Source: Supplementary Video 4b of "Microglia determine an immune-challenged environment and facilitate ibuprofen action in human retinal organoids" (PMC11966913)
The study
The authors grow retinal organoids from human induced pluripotent stem cells (line F49B7), dissociate them at week 15 and plate them as flat cultures, with or without added stem-cell-derived microglia. They test how microglia, the viral mimic POLY(I:C) and ibuprofen affect these cultures.

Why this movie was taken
It is the untreated control culture without microglia; Video 4a is the counterpart with microglia. Cells were infected at week 17 with an AAV carrying the calcium sensor GCaMP6s under the ubiquitous EF1α promoter (shown in grey, brighter when calcium rises) and filmed live at about week 20, at 37 °C, in BrainPhys-based medium. It is a single panel. The methods give baseline recordings of 5 min at 12.16 Hz. The counter at top left (0 to 3312) has no unit; it may be the frame number, so the exact time covered is unsure. Scale bar 10 µm.

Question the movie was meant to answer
What does calcium do over time in individual cells of an untreated retinal culture that has no microglia?

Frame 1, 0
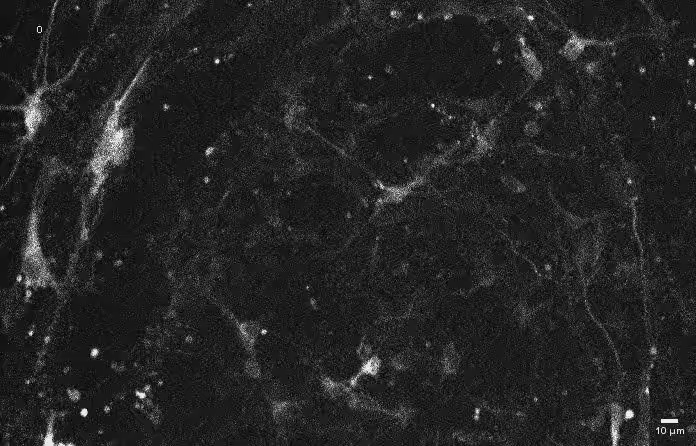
This is a flat network of human retinal cells from dissociated organoids, about 20 weeks old, in which neurons and Müller glia probably lie intermixed. The ubiquitous EF1α promoter lets GCaMP6s report from either type, so only shape hints at identity. One cell sends several thin processes out from a compact soma, as a multipolar neuron would. Its neighbours are stretched along a shared axis with thick tapering extensions, which could be glia or bipolar-shaped neurons, and long, thin, beaded neurites run across the far side of the culture.

Resting cells hold cytosolic calcium near 100 nM by pumping it out or into the ER. Neurons raise it when depolarisation or transmitter opens calcium channels; glia mostly release it from the ER through IP3 receptors, giving slower rises. GCaMP6s follows both but decays over roughly a second, so it blurs fast spiking. The recording asks which cells do this spontaneously, without microglia, POLY(I:C) or ibuprofen.

At the start, a few somata stand out while most cells are faint. One frame cannot separate high calcium from strong sensor expression; only change over time will. The small, round, bright bodies are probably cell fragments or dying cells, which no microglia are present to clear.

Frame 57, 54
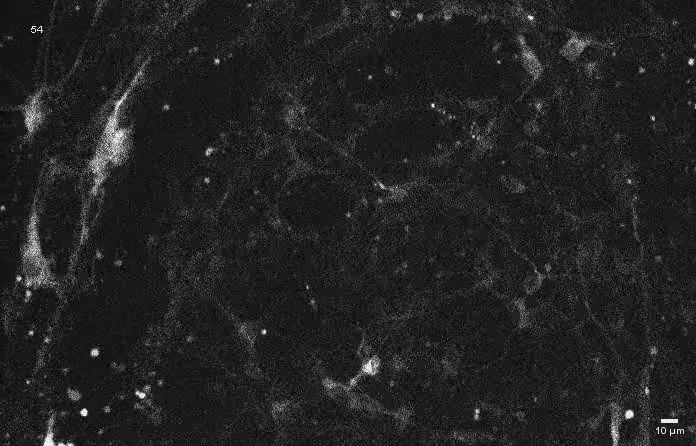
Several cells are clearing calcium from transients already under way when recording began, while others start their own. The multipolar cell dims steadily in soma and processes together, so its initial brightness was partly raised calcium, not just strong sensor expression. Pumps and exchangers are probably returning its calcium toward rest. The branched cell near the centre and the long neurites on the far side also fade.

Meanwhile, a branching cell left of centre brightens by about clock 18 to 30, then weakens. Another, faint until about clock 36, lights up in soma and processes by 48. These staggered rises argue against a culture-wide synchronous wave; cells seem to be activated individually or in small groups.

The stretched cells beside the multipolar one barely change, which makes bleaching or focus drift unlikely causes. If the counter is frames at 12.16 Hz, this spans about 4.4 s, so the declines are slow for single spikes: bursts or store release fit better.

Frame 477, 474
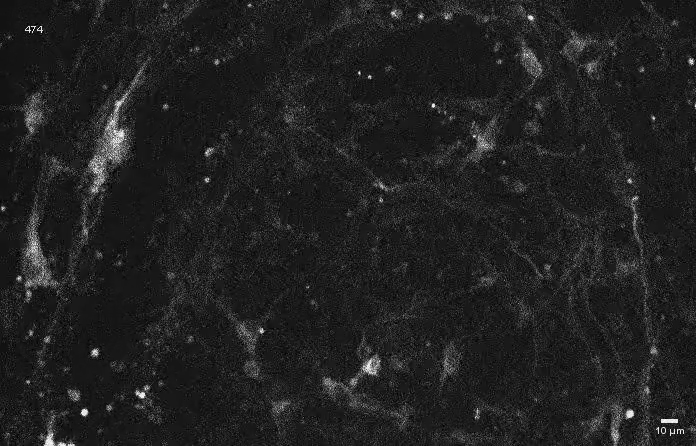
Individual cells are now firing repeated calcium transients, most on their own schedule. The multipolar cell, dim at clock 126, rises steeply at 198, peaks through soma and radiating processes near 222, dims by 336, peaks again near 426 and is fading by 474. If the counter is frames, the peaks lie about 17 s apart with nothing between, and each falls to half in 3.5 to 5 s. Single spikes reported by GCaMP6s in sensory neurons decay with a time constant near 0.7 s (PMC5898788), so these are probably bursts of spikes opening voltage-gated calcium channels, although ER release remains possible. Its repeated recovery shows that it still clears calcium well.

Other cells peak at different times: a triangular cell low and left of centre at 126, with the rounded body joined to its lower end; the central cell at 336; and the branched upper-far cell and fine far-side neurites at 474. The triangular cell and its rounded body rise together at about 96, 320 and 468, so they are either one cell or tightly coupled. At about 324 a cell in the far upper corner and its long fibre along the upper edge rise with them, a single overlap that could be chance.

The stretched cells lose only about 8% of their signal, so strong sensor expression or sustained calcium is likelier than transients.

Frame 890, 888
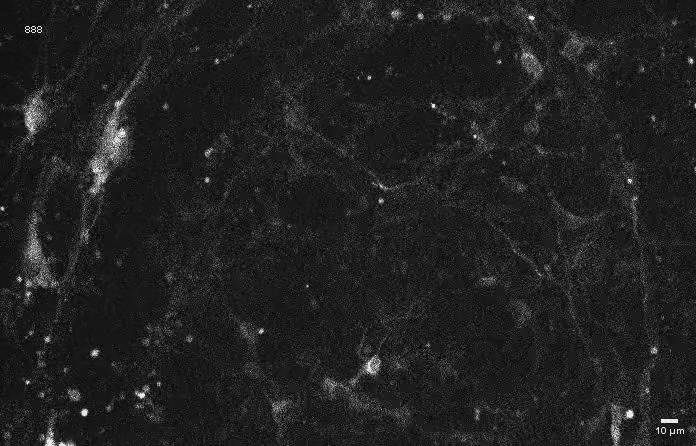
The multipolar cell goes on firing calcium transients at irregular intervals. Its calcium rises at clock 528, surges again near 570 before recovering, falls back through 684 to 822, then rises at 834 and is already past its peak by 888. If the counter is frames, the double event began about 11 s after the previous one, but the next came 25 s later, so the cell is probably driven by fluctuating excitability or synaptic input rather than a regular pacemaker.

While it is quiet, other cells are active. The central cell is bright at 684. At 750 the triangular cell and its rounded body, a cell near the lower far edge, and the far-corner cell with its fibre along the upper edge are all brighter. The triangular and far-corner cells began within about half a second of each other, as they did at 324, although they lie nearly 300 µm apart. A second match makes shared input or an axonal link more plausible, but the triangular cell also fires at 468 and 822 without it. By 888 these cells have mostly faded, and a curved process near the far-side neurites has brightened.

The stretched cells show no transients but have slowly lost 13 to 17% of their initial signal, which could be bleaching, a focus shift or falling calcium.

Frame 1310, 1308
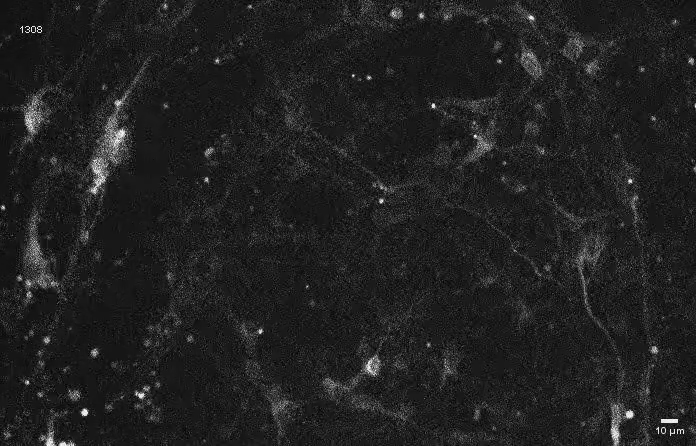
The multipolar cell keeps firing irregular transients. It is dim at clock 960, rises at about 1014 to a peak near 1038, recovers by 1170 to 1236, rises again at about 1248 and is already declining by 1308. If the counter is frames, these onsets are 19 s apart, after a gap of 15 s.

Two overlapping far-side cells behave differently. A spindle-shaped one is visible at 1032 and 1098. Its neighbour, with a long smooth process, rises from about 1146, stands out at 1170 and, after partial recovery, surges again at about 1302, a raised period of at least 13 s. That suits repeated bursts, prolonged depolarisation or slow ER release better than one spike. The long process resembles an axon, but glia remain possible.

Other cells take turns: the far-corner cell with its fibre near 1032, the straight far-side neurite at 1098, then the branching cell left of centre and the central cell, both bright at 1236, though the first began about 6 s earlier, which argues against a common trigger. The triangular cell and its rounded body fire at 990 and 1146, and the far-corner cell joined the first of these within about 1 s, their third match.

The stretched cells continue to fade without transients: the lower one has lost about a quarter of its signal and the upper one's long process about a third.

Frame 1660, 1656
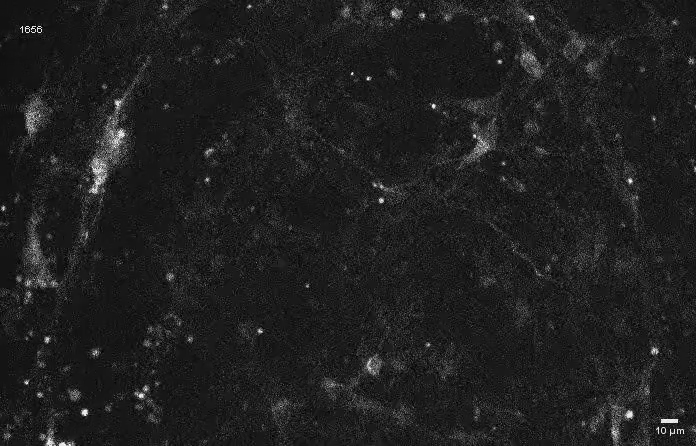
The far-side cell with the long process finally clears its calcium. Its process is still bright at clock 1368, weak by 1428 and nearly lost by 1542. If the counter is frames, the elevation lasted about 21 s at half height. It was built from two surges, near 1146 and 1302, so calcium entry or release was repeated rather than a single slow decay.

The multipolar cell fires twice in close succession. It recovers by 1428, rises at about 1488 to a peak near 1518, falls only part-way by 1572, then rises again at 1584 and is fading by 1656. These onsets are about 20 and then 8 s after their predecessors, so its timing is far from rhythmic.

The branching cell left of centre brightens at 1368 and 1542 without the central cell, which peaks at 1602 without it. This weakens any suggestion that the pair shares input. The straight far-side neurite is active at 1482, the spindle-shaped far-side cell at 1542, and the branched upper-far cell, dim at 1428, is bright again at 1656.

One group does recur together. The triangular cell, its rounded body, a faint neighbour nearer the debris and the far-corner cell all rise within about 1.5 s at 1308 to 1324 and again at 1506 to 1524. Every far-corner event so far has matched the triangular cell, so a shared input or a long axonal connection is probable.

The lower stretched cell has lost about a third of its signal, while the lower end of the upper one has begun to brighten.

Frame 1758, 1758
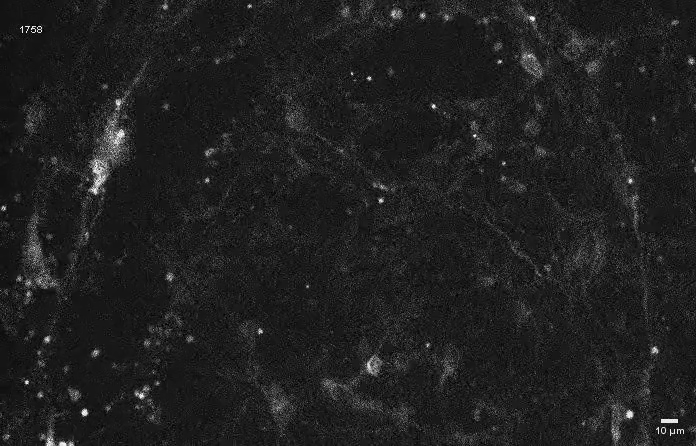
The culture's activity passes to a different set of cells as the earlier ones clear their calcium. The multipolar cell completes its decline. The branched cell in the upper far region, bright at clock 1656, fades through 1692 and is much dimmer by 1710. If the counter is frames, that takes about 4 s, fitting the end of a burst or store release better than a single spike.

A spindle-shaped far-side cell rises by 1674, is bright in its soma and tapering process from 1692 to 1722, and is diffuse by 1758. Left of centre a whole cluster rises at about 1674 to 1686: two branched cells, the triangular cell with its rounded body, and the faint cell beside it. The triangular cell, its rounded body and the faint cell have started together before, so shared synaptic input or direct coupling is likely for those; the branched cells may have joined by chance.

The straight far-side neurite follows at 1722, peaks near 1728 to 1740 and starts to decline by 1758. Its seconds-long lag behind the spindle cell is too slow for direct spike conduction, so independent activation is more likely. The stretched cells change little over these 8 s, though both somata remain dimmer than at the start.

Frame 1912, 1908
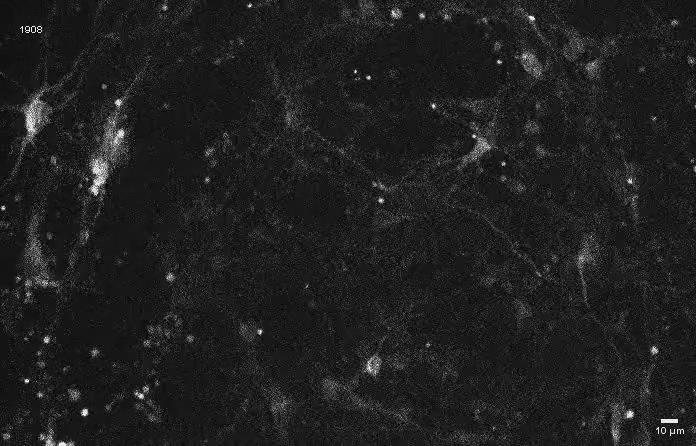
The multipolar cell fires again after a long rest: it stays dim until a rise begins near clock 1884, then is bright through soma and radiating processes by 1908. If the counter is frames, this onset comes about 25 s after the last, following gaps of 20 and 8 s. The cell therefore keeps no fixed period, and variable excitability or synaptic input fits better than a pacemaker.

The branched cell in the upper far region peaks near 1818, dims by 1884 and is bright again at 1908, its onsets only about 9 s apart. Cells therefore differ in recovery time, and its shared timing with the multipolar cell at 1908 may be chance.

The far-side cell with the long process, quiet since its earlier elevation, reactivates by 1836 and is still high at 1908, another elevation lasting many seconds; its spindle-shaped neighbour stays quiet. The triangular cell and its rounded body, low and left of centre, brighten together from about 1836, are bright at 1860, then fade, this time without the far-corner cell, so that more distant partnership is not obligatory.

The stretched cells show no transients: the lower one keeps fading, while the lower end of the upper one goes on brightening slowly.

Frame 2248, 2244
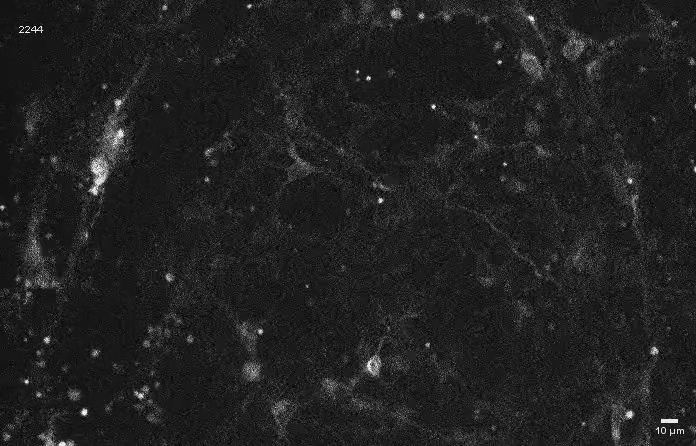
The multipolar cell keeps varying its interval and the size of its response. It clears calcium after clock 1908 and is dim by 2022, yet its soma and lower process brighten again at 2076, peak near 2100, then fade to faint by 2244. If the counter is frames, that gap is about 15 s, after one of 25 s. The second rise is about a quarter smaller, perhaps because fewer spikes or less store calcium contributed.

The branched upper-far cell reactivates, moderately bright at 2022 and 2190, but not at 2076, so its shared timing with the multipolar cell at 1908 was probably chance. The far-side cell with the long process is still high at 1968 and recovers by 2076, about 17 s at half height, while its spindle-shaped neighbour lights up separately near 2022. A cell near the lower far edge is also bright at 1968, and a branched far-side cell peaks close to 2064.

The triangular cell, the faint cell beside it and the far-corner cell with its fibre again start together, at about 1974 and 2140. The straight far-side neurite follows the second event by some 2.5 s. The rounded body joined to the triangular cell has pulsed in phase with it, but after 2140 it stays bright between pulses. It keeps the same width of about 8 µm, so it is not swelling; sustained calcium or a shift of focus onto it could explain the change.

The lower stretched cell continues to fade without transients.

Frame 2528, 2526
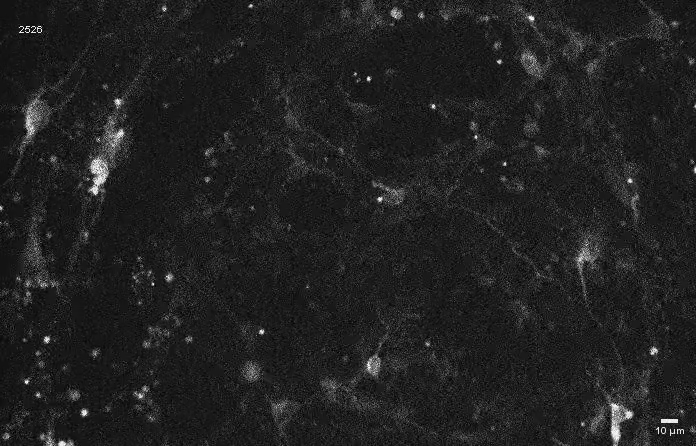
The multipolar cell fires two more calcium transients. It is faint at clock 2292, rises at about 2316 and is bright through soma and processes at 2340, nearly back to baseline by 2436 to 2478, and rising again by 2526. If the counter is frames, these onsets follow gaps of about 20 and 16 s. Such intervals support variable excitability or synaptic input over a fixed pacemaker.

Other cells still take turns. The branched upper-far cell brightens at 2292 and again at 2436. Two neighbouring far-side cells are active in sequence: the spindle-shaped one is bright at 2436, then the one with the long tapering process rises from about 2460 to 2526, so its calcium climbs over roughly 5 s, as with repeated bursts or store release. By 2526 the central cell and the lower far-edge cell are also bright; one overlap does not show coupling. The triangular cell, its rounded body and the faint cell beside it fire together at about 2355, without the far-corner cell.

A cell-sized cluster of puncta near the debris emerges gradually between about 2250 and 2500 and persists. Unlike a transient, it does not fade, so it may be a cell fragmenting, sensor-filled vesicles, or debris coming into focus. The rounded body also stays bright, and the stretched cells fade further apart from the bright lower end of the upper one.

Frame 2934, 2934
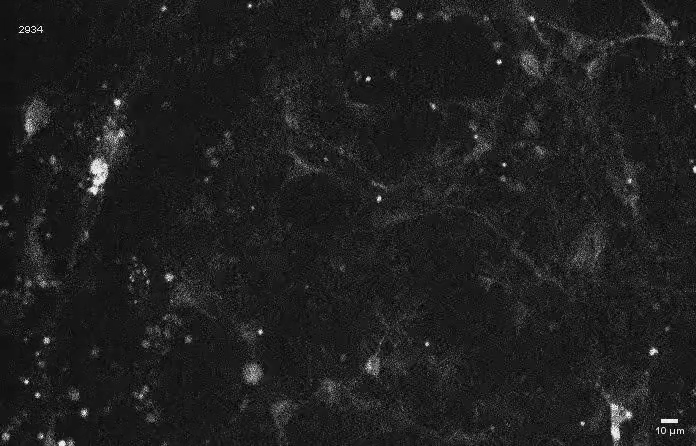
The multipolar cell completes one calcium transient, rests, then fires another. Its soma stays bright to clock 2592, is nearly lost from 2730 to 2796, then rises from about 2838, lights up with its processes at 2868 and is fading by 2934. If the counter is frames, that gap is about 27 s, after one of 16 s, so variable excitability or synaptic input remains the better explanation.

The far-side cell with the long tapering process holds its calcium high past 2664, about 19 s at half height, which again implies sustained entry or repeated release. It recovers by 2796. The brightening beside it at 2868 belongs to its spindle-shaped neighbour.

Other cells keep different schedules. The central cell is quiet by 2592; the branched upper-far cell is active near 2592, then fires separately at about 2676 and 2778. The far-corner cell and its fibre along the upper edge are bright at 2868 and again at 2934. The second event starts with those of the triangular cell and the faint cell beside the puncta, all at about 2928, so this group still fires together across nearly 300 µm.

The puncta cluster persists little changed, which favours debris or vesicles over active fragmentation. The stretched cells fade further, while a compact bright body increasingly dominates the lower end of the upper one.

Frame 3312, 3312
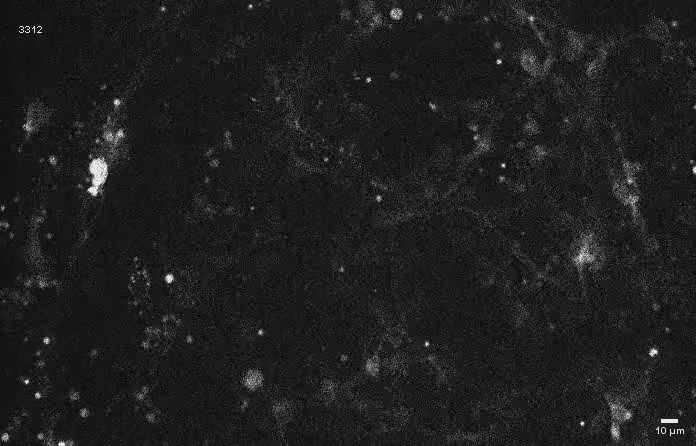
The multipolar cell ends the recording still firing within its earlier range of intervals. It is dim at clock 2994, rises at about 3006, is dim by 3120 to 3186, rises again at 3204 and is fading at 3312. If the counter is frames, the last two gaps are about 14 and 16 s, after one of 27 s. Both transients are roughly half the size of most earlier ones; weaker bursts or loss of focus could explain this.

Among the far-side pair, the spindle-shaped cell is bright at 3060 and relaxes by 3120, then its neighbour with the process holds high calcium from about 3192 to 3312. That roughly 10 s suggests repeated bursts or store release. Others take turns: the central cell at 2994, the branched upper-far cell at 3120, and the branching cell left of centre at 2994 and 3186. At about 3138 the triangular cell, the faint cell beside the puncta and the far-corner cell start together once more, with the branching cell close behind.

Without microglia, then, many cells generate recurring transients to the end, mostly on separate schedules but with one recurring co-active group and no culture-wide wave. The upper stretched cell's soma is now about half as bright as at the start and the lower one about a third, while a compact bright body remains at the end of the upper one and the puncta persist. Whether microglia change any of this requires Video 4a.

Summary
Retinal cells in this microglia-free culture raise and clear calcium repeatedly, as GCaMP6s reports. If the counter is frames, it covers about 272 s. The multipolar cell, already bright at clock 0, starts 14 clear transients after an initial one at 198, at gaps of 8 to 27 s (mean 17.7 s, coefficient of variation about 0.3), so it is irregular throughout. Each typically rises in 2 to 4 s and falls to half in 3.5 to 5 s, as bursts would. The branched upper-far cell fires faster, about every 11 s, and the central cell every 27 to 46 s. Two overlapping far-side cells alternate: a spindle-shaped one, and one with a long process that holds calcium high for 17 to 21 s at half height (about 1170 to 1428, 1836 to 2040, 2472 to 2706).

The stretched cells never fire a clear transient but fade throughout: by 3312 the upper soma keeps about 54% of its signal and the lower about 36%, while a compact body at the upper cell's end brightens by about 65%. Fine processes elsewhere also dim. Some small round bodies fade as others brighten, which points to a shift of focus, so late intensities are less reliable.

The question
Largely answered for this field. Individual cells show spontaneous, recurring transients, each with its own rate, and there is no culture-wide wave. Most pairs of cells are independent, and the multipolar cell's events are confined to its own soma and processes. One group is not independent. A triangular cell low in the culture and the rounded body joined to it share 14 of 15 onsets of the rounded body; a faint neighbour shares 12 of 13; and a cell in the far upper corner, nearly 300 µm away, with its long fibre along the upper edge, shares 9 of 11 within about 2 s, where about 3 are expected by chance. Shared input, an axonal link or gap junctions could do this. Cell types are unlabelled. In the paper's separate TTX and EGTA movies, transients are frequent in the first half and nearly absent later, from about 1670 and 2000 respectively, consistent with sodium spikes and external calcium being needed; the same probably holds here but was not tested in this culture. One field without microglia cannot show their effect.

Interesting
First, the distant co-active group suggests that long fibres organise part of the activity. Confidence is high that the events coincide, low on the cause. Gap-junction and synaptic blockers, or stimulation of one member, would test it.

Second, the upper stretched cell seems to condense into a bright body, a puncta cluster emerges between about 2250 and 2500, and the rounded body stays bright after 2140 although its width, about 8 µm, does not change. Calcium overload, vesicle formation or death could contribute, but a focus shift may explain much of it. Confidence is low on cause. Z-stacks, a calcium-insensitive fluorophore, a death dye and added microglia would help.

Third, transients of a few seconds coexist with elevations of 17 to 21 s that contain repeated surges, suggesting repeated bursting or a different calcium source. Confidence is moderate for the durations, low for the mechanism. Store depletion, calcium-channel block and later staining for neuronal and Müller markers would separate these.

